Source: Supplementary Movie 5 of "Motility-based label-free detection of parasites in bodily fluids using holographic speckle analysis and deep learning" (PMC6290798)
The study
The authors build a portable lensless microscope (650 nm laser, image sensor under a fluid-filled capillary) that looks for parasites by computing how the holographic pattern changes over time. Most tests use trypanosomes in lysed blood or artificial spinal fluid.

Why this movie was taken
It is a preliminary test on a different parasite, unstained Trichomonas vaginalis (the cultured strain is G3), here in culture medium. An opening card shows a computed map of frame-to-frame change (black-red-yellow-white, scale 0 to 0.2; bar 1 mm) with three numbered insets (bars 50 µm). Each numbered spot, labelled Trichomonas, is then shown refocused by computer: amplitude left (0 to 1), phase right (-0.5 to 1.5 pi), bar 20 µm. The meaning of the red dotted circle is not stated; it probably marks the selected spot. About 26.6 frames per second; a printed clock reaches 2.218 s at frame 60. Each clip plays three times in real time, so the clock restarts.

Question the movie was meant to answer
What does the object at each selected spot look like, and what, if anything, does it do over time?

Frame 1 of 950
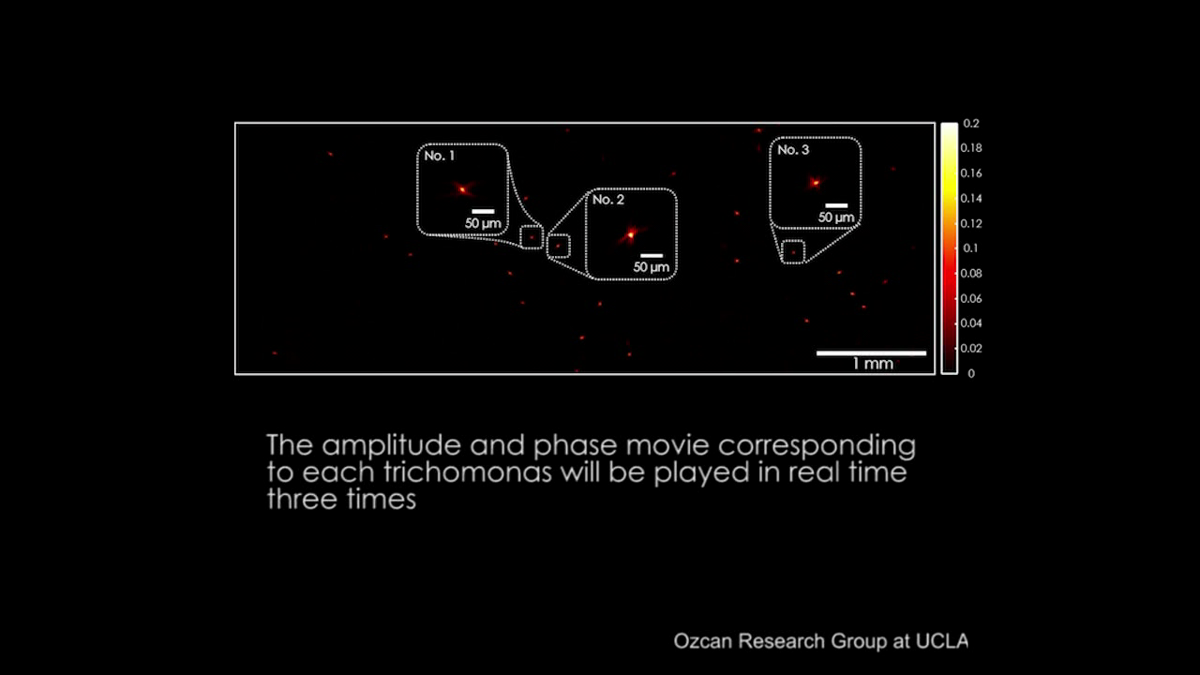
Each spot on this map is a place where something in the culture medium kept changing the light passing through it, and the authors read these spots as living Trichomonas vaginalis. The parasite is a single-celled flagellate, typically about 10 µm long. Four flagella beat freely at its front, and a fifth runs back along the body as the edge of an undulating membrane; a microtubule rod, the axostyle, stiffens the cell. Dynein motors bend the flagella using ATP, made partly in hydrogenosomes, mitochondrion-related organelles that work without oxygen. In other work, free cells swim with a jerky, rolling motion and become amoeboid on host epithelium.

The map summarises activity over time, so it shows no cell body or flagellum yet. A couple of dozen isolated spots lie scattered over roughly 6 by 2 mm, as expected for dispersed single cells. The three enlarged spots have compact cores, smaller than their 50 µm bars, so the activity is local; probably these cells beat or wobble more than they travel, although the computation also shapes the spots. Drifting debris or Brownian jostling could contribute. The refocused clips, with contrast from the unstained cell's own absorption, scattering and refractive index, will test whether each object looks and moves like a flagellate.

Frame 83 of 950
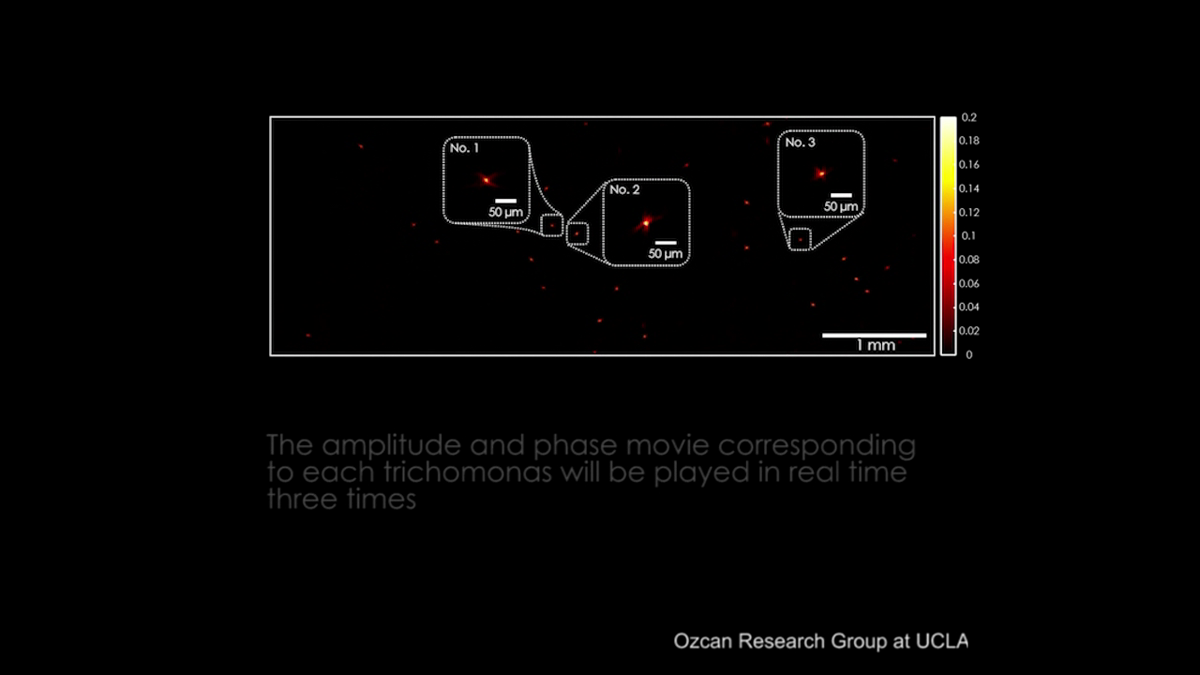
The parasites show no new behaviour here: the same still activity map merely shrinks as the card gives way to the clips, and every spot keeps its place relative to the others. That steadiness says nothing about whether the cells stayed put, because the map already condenses a period of recording into one picture.

The map does suggest that the selected cells differ in how strongly they disturb the light, since the core of No. 2 is brighter than those of No. 1 and No. 3. A more vigorous flagellar beat or more body rocking could cause this, but so could a larger cell or one at a different depth, so brightness cannot be read as beat strength. Nos. 1 and 2 lie roughly a quarter of a millimetre apart, many cell lengths, so each probably generates its own signal rather than being stirred by the other.

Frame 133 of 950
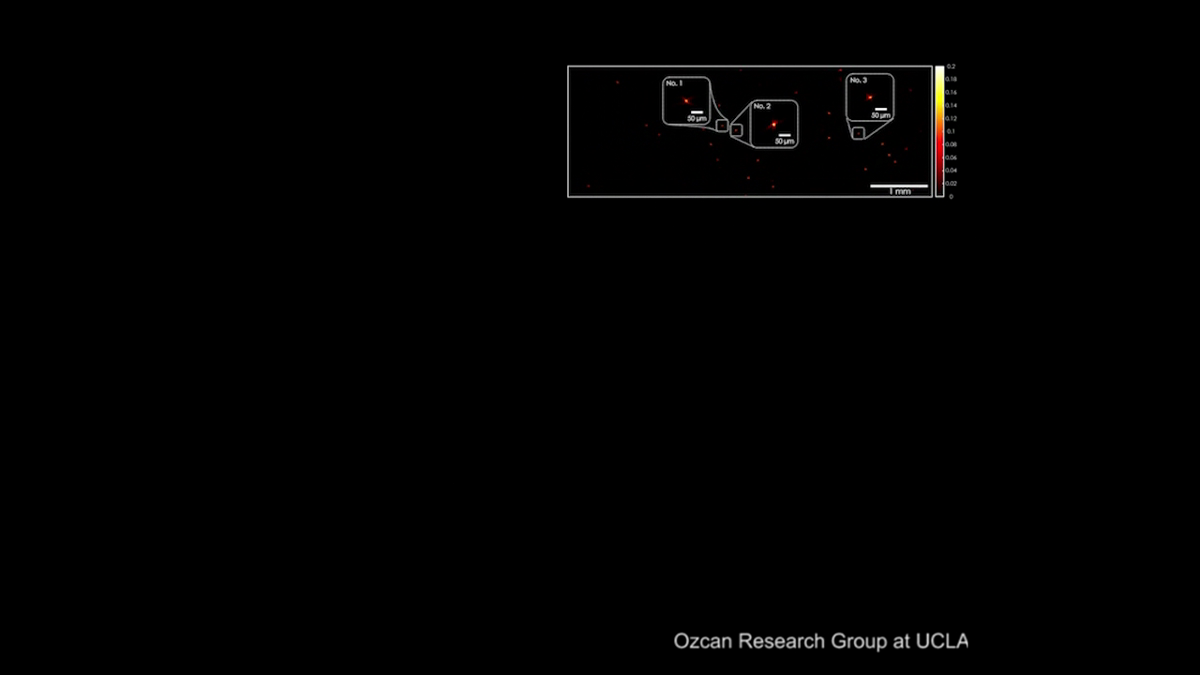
The parasites do nothing new that can be seen here: the same still activity map only gets smaller, and the spots keep their relative positions and brightness, so this interval carries no information about swimming or flagellar beating.

One feature of the population does hold on the map. The active spots stay mostly single, commonly a hundred micrometres or more apart, with no dense cluster. In other work, strongly adherent T. vaginalis strains tend to clump in culture, whereas G3 adheres poorly and clumps little, so scattered spots would fit mostly solitary cells. Dilution of the sample would give the same pattern, and the map cannot resolve two cells touching within one spot or reveal cells that are not moving. Whether each selected spot holds one flagellate, a dividing or touching pair, or something else must wait for the refocused clips.

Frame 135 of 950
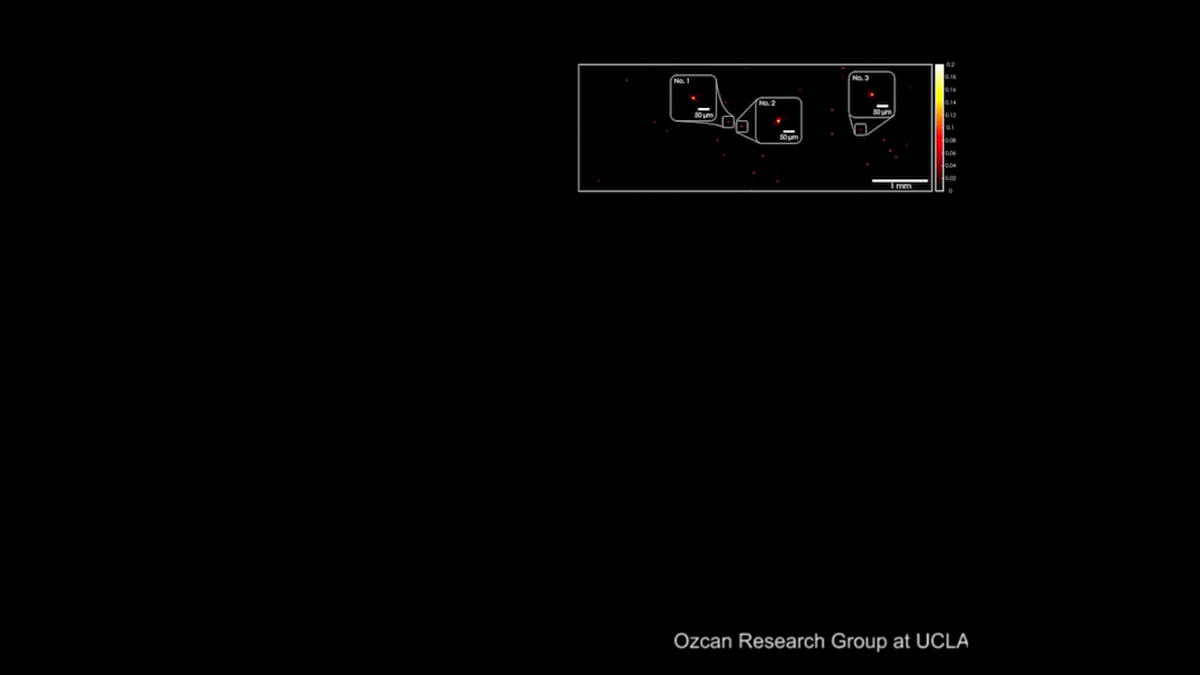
The parasites show no new activity: the same still map shrinks a little further, with every spot keeping its relative place and brightness. The interval therefore says nothing about swimming or beating, and absence of change here is not evidence that the cells were still.

The enlarged spots do hold one spatial clue. All three have a faint, uneven fringe that reaches beyond the compact core, up to about 50 µm from it at No. 1, farther than a typical cell body about 10 µm long. A cell that rocked or shifted slightly while its flagella beat could leave such a trace. However, a beating cell that stays in place also changes the diffraction pattern around itself, and the map's computation may not fully gather that change back into the core. Because the fringes are star- or cross-shaped and surround every selected cell, they are probably mostly diffraction and cannot be read as swimming tracks or as the outline of flagella.

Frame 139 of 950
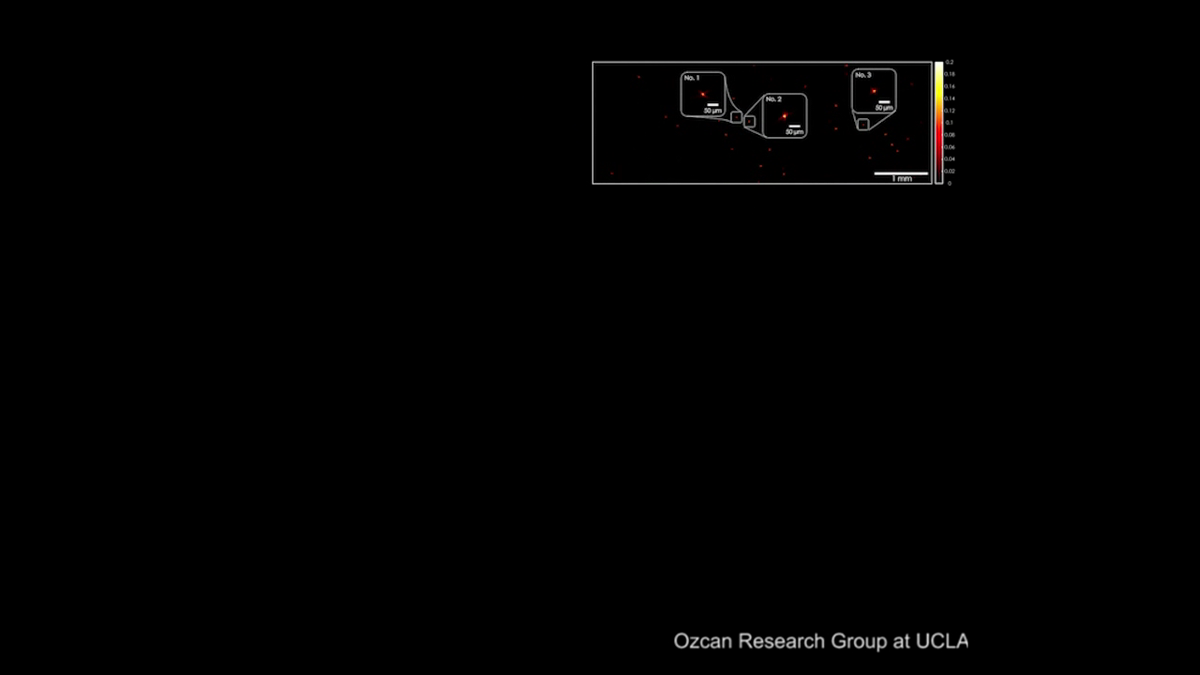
The parasites again show no new behaviour: the same computed map shrinks a little more, and the spots hold their relative places, so this brief interval tells us nothing about how the cells move.

What the map cannot separate is the source of each signal. A flagellate held in place with beating flagella, one rolling on its axis as its undulating membrane ripples, and one jerking back and forth over a few micrometres could all leave a similar compact spot. The refocused clips should help to tell these apart, because rolling would change the cell's outline and phase, while short jerks would shift its centre. Individual flagellar strokes will probably be harder to follow, since the flagella are only a fraction of a micrometre thick and may bend substantially between frames about 38 ms apart.

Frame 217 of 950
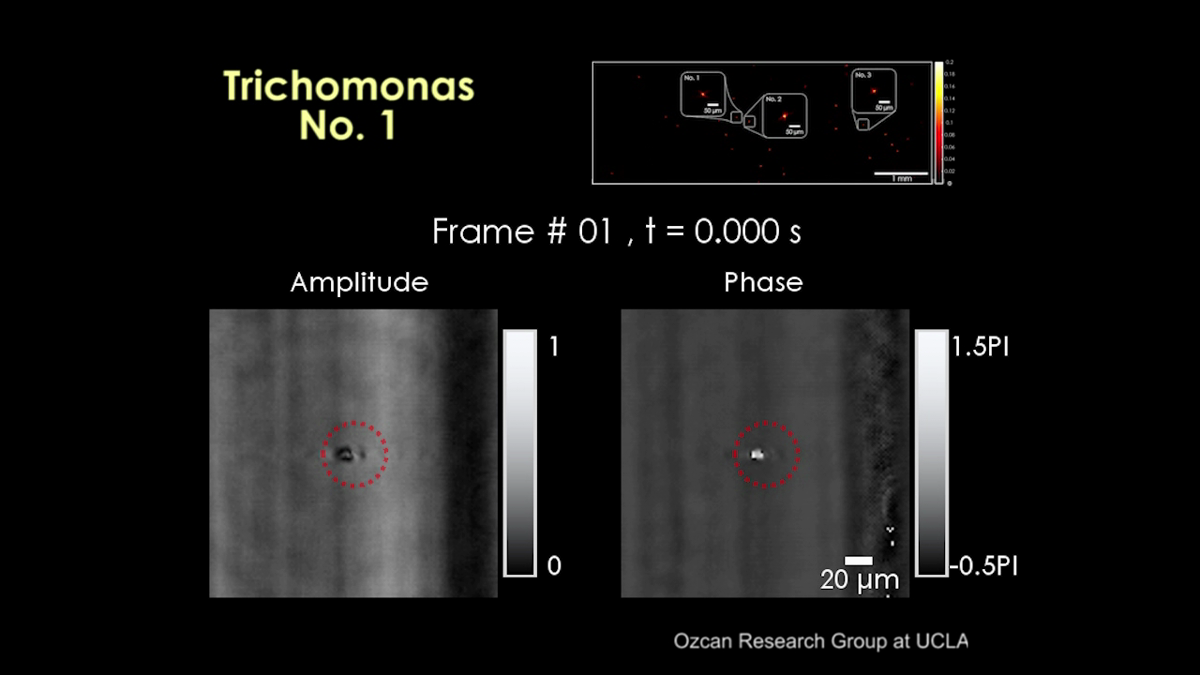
Trichomonas No. 1 now appears as a single compact body, so at least one spot on the activity map does hold a discrete object of the right size for this parasite. Its strong phase core is roughly 10 µm across, with a somewhat larger dark patch at the same place in amplitude. A shift of about half a wavelength or more would be reasonable for several micrometres of protein-rich cytoplasm, denser than the medium, with nucleus, axostyle and hydrogenosomes adding to it. Dense debris could do the same, so the identification still rests on behaviour.

The dark patch is uneven, and a fainter mark lies about 10 µm from its centre on one side. That mark could come from the flagella or a protruding part of the cell, but a diffraction fringe is at least as likely, and no flagellum is resolved. This is time zero of the clip, so no movement can be judged yet.

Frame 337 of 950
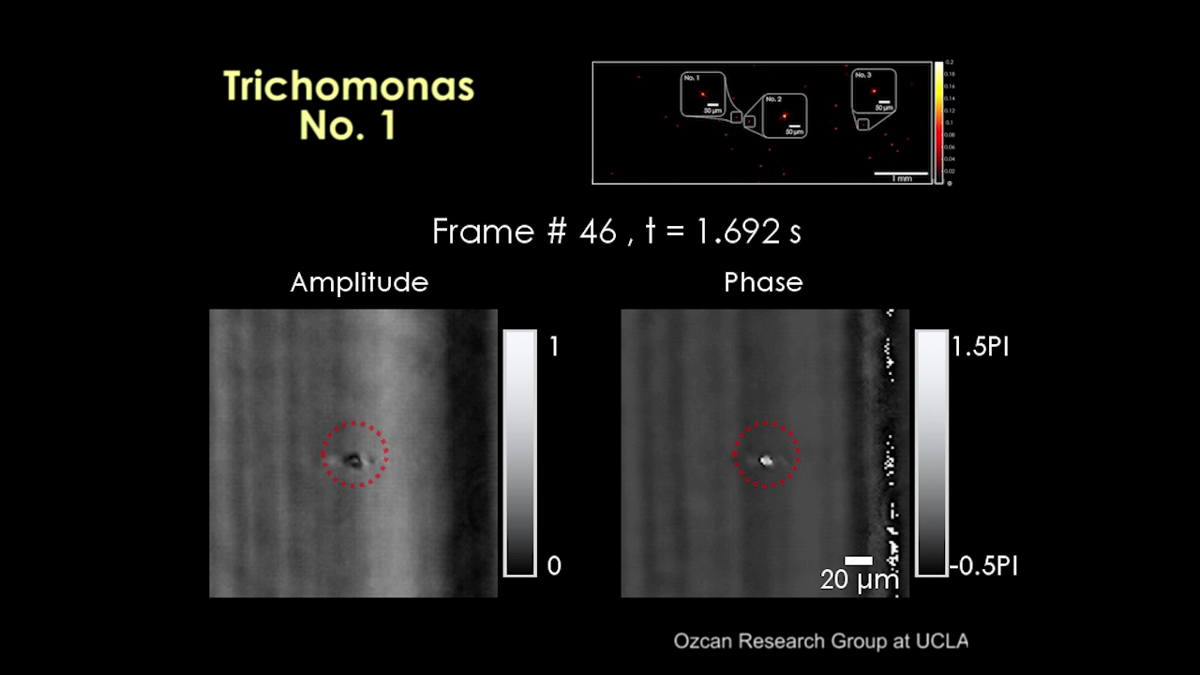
Trichomonas No. 1 moves by about one body length, roughly 8 µm in 1.7 s, and its pace is uneven. Followed by the printed clock (the clip has restarted, so its return to the start is replay), it hardly moves for the first 0.15 s and then travels mainly across the background stripes at about 8 µm/s until 0.75 s. It then slows to about 4 µm/s and turns to run more along the stripes. Brownian jostling should move a body this large less than about 1 µm in that time. A start, a faster stretch and a turn suit uneven flagellar beating better than steady drift, although gentle flow may contribute, and the neighbouring fringes also change, so part of the sideways shift may not be the cell's own.

The body may also roll or flex, but only weakly as far as this clip can show. Its amplitude outline goes from nearly round to slightly oval after about 1.35 s. The phase core changes more, yet the cell's phase shift reaches the limit of the scale and probably wraps at the edge, which can reshape the core by itself. The faint side mark travels with the cell, as either flagella or diffraction would. No beat is resolved, so movement alone does not yet prove a living flagellate.

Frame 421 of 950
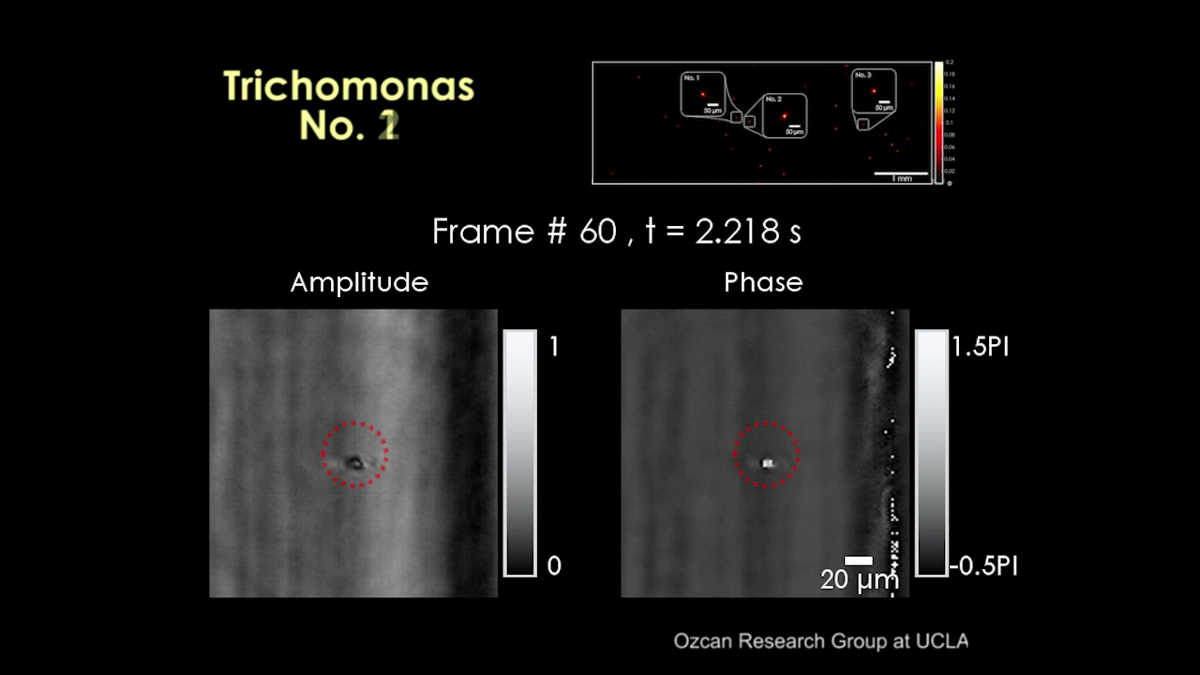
Trichomonas No. 1 keeps creeping to the end of its clip without darting. From 1.69 to 2.22 s it moves another 2 µm or so, mainly along the background stripes. Over the whole recording it covers about 10 µm, an average near 4.5 µm/s or roughly half a body length per second, with the fastest, most sideways stretch before 0.75 s. That is slow for this flagellate: in the authors' companion recording of T. vaginalis in buffered saline, three cells imaged the same way covered about 15, 26 and 33 µm in the same time. Probably its flagella are beating weakly or the body is partly held at a surface. A slow flow could also carry it, although a steady flow would not by itself explain the early change of pace.

The cell stays a single compact body, slightly oval in amplitude over this stretch. Its phase core alternates between angular and rounder outlines, which fits slow rolling or flexing, but the phase shift is at the limit of the scale, so clipping and wrapping may cause much of that change. The replays repeat one recording and add no independent evidence. Although the title is already changing to No. 2, the cell shown is still No. 1.

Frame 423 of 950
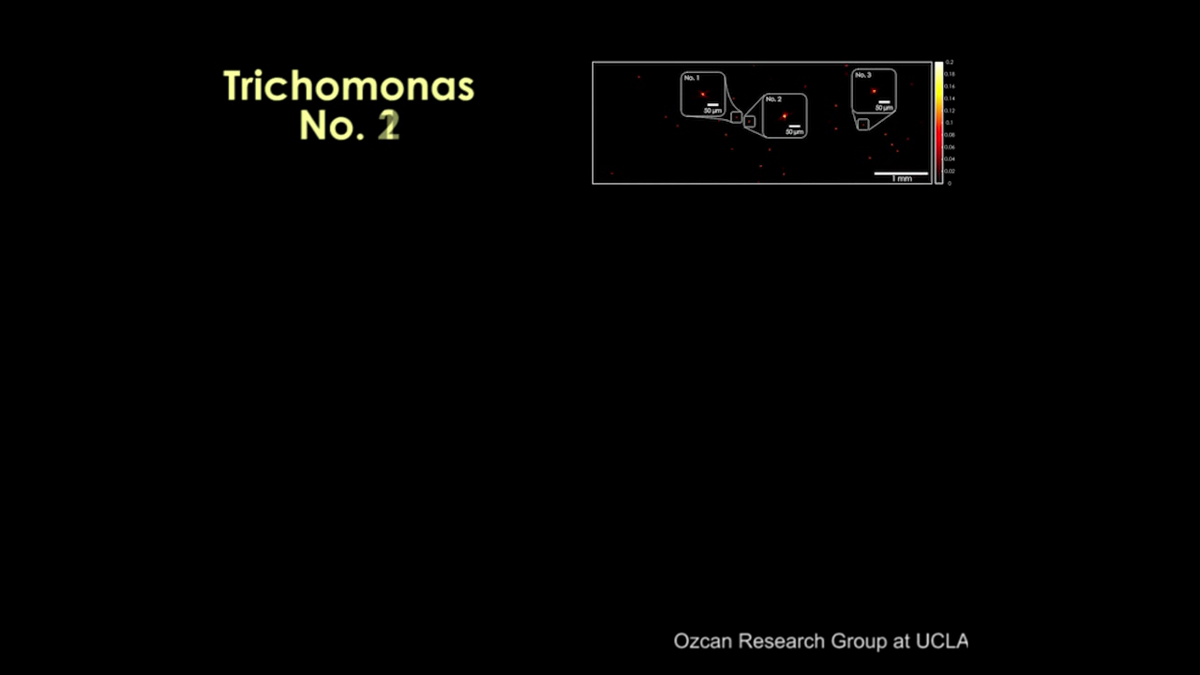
No parasite is in view: the clip of Trichomonas No. 1 has ended and No. 2 has not yet appeared, so the blank panels are an editing gap, not a cell leaving, dying or stopping. The small activity map is unchanged.

No. 2 may supply the neighbour that No. 1 lacked. The two cells lie only about a quarter of a millimetre apart and were probably recorded together, so a shared flow should carry both in similar directions, although its speed could differ with depth. Clearly different paths, or turns and rolling at different moments, would point instead to each cell's own flagella and undulating membrane. No. 2 also has the brighter core on the map, so a larger or faster change in position, outline or phase would support stronger activity there. A cell that is simply larger or denser could also give a brighter core without beating harder.

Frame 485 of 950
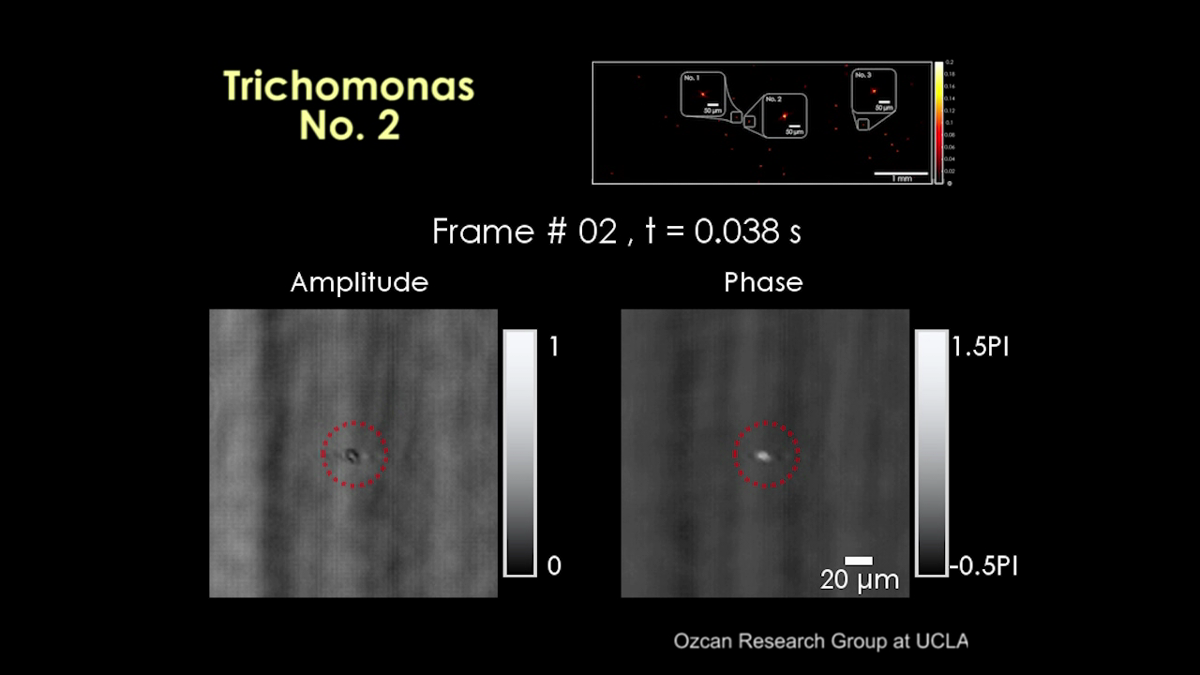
Trichomonas No. 2 now appears as a single compact body, so this spot also holds an object of about the right size for one flagellate. Its dense phase core is oval, roughly 9 to 10 µm long and 6 µm wide, which suits the ovoid or pear-shaped body of a free-swimming *T. vaginalis*, stiffened lengthwise by the axostyle. In amplitude the cell is a dark ring around a lighter centre, probably because the nearly transparent cytoplasm bends light most at its edges, though slight defocus would do the same.

Faint marks flank the body on both sides. All the flagella arise at the anterior end, so paired marks are more likely diffraction than flagella.

No. 2 delays light much less than No. 1: its phase shift peaks near half a wavelength, whereas No. 1's reached the top of the scale, at least three quarters of a wavelength. It is also no larger. So a bigger or denser cell is a poor explanation for its brighter map core; stronger movement or a different depth remain possible. With only t = 0.038 s of this cell in view, its movement cannot be judged.

